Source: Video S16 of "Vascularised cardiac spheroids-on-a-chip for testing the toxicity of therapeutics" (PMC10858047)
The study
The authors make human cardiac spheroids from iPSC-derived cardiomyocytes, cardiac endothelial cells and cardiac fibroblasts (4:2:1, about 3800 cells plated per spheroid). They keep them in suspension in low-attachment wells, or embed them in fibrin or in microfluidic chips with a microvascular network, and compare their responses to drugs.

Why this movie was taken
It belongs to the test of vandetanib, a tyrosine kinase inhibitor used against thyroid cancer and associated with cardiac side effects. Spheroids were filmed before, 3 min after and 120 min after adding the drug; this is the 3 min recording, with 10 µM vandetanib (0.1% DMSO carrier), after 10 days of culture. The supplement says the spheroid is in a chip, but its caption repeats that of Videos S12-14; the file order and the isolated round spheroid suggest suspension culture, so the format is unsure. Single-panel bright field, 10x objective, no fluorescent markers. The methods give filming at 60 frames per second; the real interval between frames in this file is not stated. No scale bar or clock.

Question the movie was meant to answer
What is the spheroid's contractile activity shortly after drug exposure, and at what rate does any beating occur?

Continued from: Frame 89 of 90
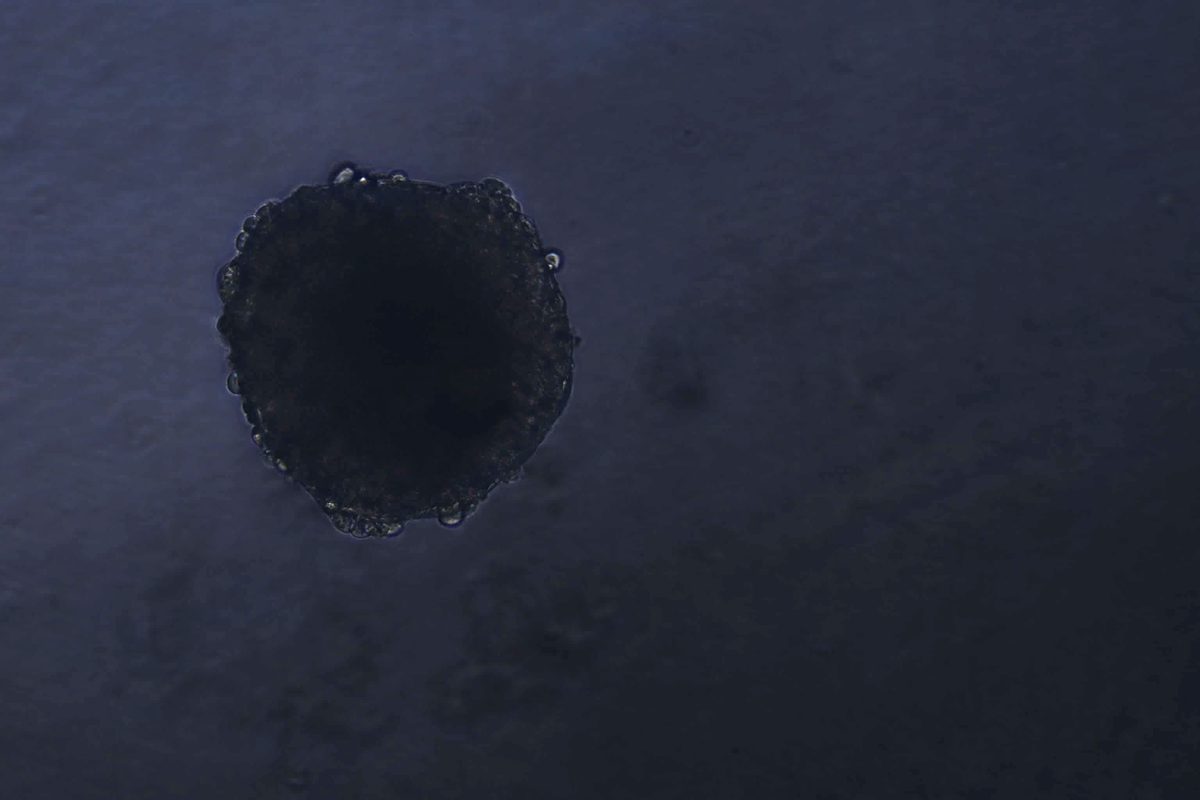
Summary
Coupled cardiomyocytes drive this spheroid's beating. A pacemaker action potential probably triggers calcium release and sarcomere shortening, which adhesions and matrix transmit to the surface. Calcium removal and elastic recoil would then restore diastole.

Eight contractions are visible, with onsets near frames 2, 14, 27, 39, 51, 63, 74 and 88, about 12.2 frames apart. In each, lower-left surface cells slide up while the right margin draws in. The upper cells then move rightward by about 3% of the diameter, the upper margin sinks and the upper-right cells descend (frames 5, 17, 29, 42, 54, 65, 77, 89). The lower left usually recoils first. Rest follows for roughly half of each cycle, and seven recoils are recorded; the eighth is cut off. The spheroid stays intact, with no sign of contracture, 3 min after vandetanib. No frame interval is stated and about one frame in four repeats the previous image, so times are frame numbers only.

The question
Partly answered. The spheroid contracts rhythmically shortly after exposure, with eight beat onsets in 90 frames, separated by rests such as frames 25, 49 and 72. Its rate is about one beat per 12.2 frames. At 60 frames per second that would be roughly 295 beats per minute, implausibly fast for these cells, so the file's frames probably span more time than that and beats per minute cannot be given. Rhythm is regular within the sampling; the longest interval, before frame 88, is about 13 frames.

The companion films have similar repeated frames, so their frame counts are probably comparable. The pre-drug film (S15) shows a beat every 9.3 frames or so, which suggests about a quarter fewer beats per unit time here. The vehicle films also slow, from about 10 frames (S9) to about 12 at 3 min (S10). Most of the early slowing may therefore come from injection, cooling or handling rather than vandetanib. At 120 min (S17) no beating is visible in 52 frames. The spheroids cannot be matched by eye between films, and each condition checked is one recording.

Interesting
First, the twist-like stroke, with early lower-left recoil, could reflect oblique cardiomyocyte alignment or uneven stiffness. I am confident of the repeated pattern but unsure of its cause; rocking could contribute. Stroke size may also alternate by roughly a fifth between beats, a possible sign of unstable calcium cycling, but sampling is too coarse to be sure. Fast calcium imaging with light-sheet microscopy, then sarcomere staining, would separate these.

Second, resting positions are not fully restored. From frame 1 to frame 87 the left flank creeps down, the bottom cells rightward and the upper cells leftward, by about 1–2.5% of the diameter, a slow turn opposite to the stroke. Surrounding debris stays still. The vehicle-treated spheroid (S10) shifts even more, so vandetanib is not needed to explain this; a loosely resting spheroid ratcheted round by its own beating is one possibility. Filming with beating stopped by blebbistatin would test it.

Third, the contrast between brisk beating at 3 min and none at 120 min fits a slower action than simple channel block. In other work vandetanib blocks hERG with an IC50 near 1.15 µM and also inhibits sodium current in iPSC-cardiomyocytes (PMC5891061), and a selective hERG blocker slows spontaneous contraction (PMC7582727). Drug penetration into the core, cumulative channel block or kinase inhibition could all explain the delay, and the silent spheroid may be a different one. Confidence in any drug effect at 3 min is low. Timestamped recordings of one identified spheroid with voltage dye, vehicle and a selective hERG blocker would distinguish them.

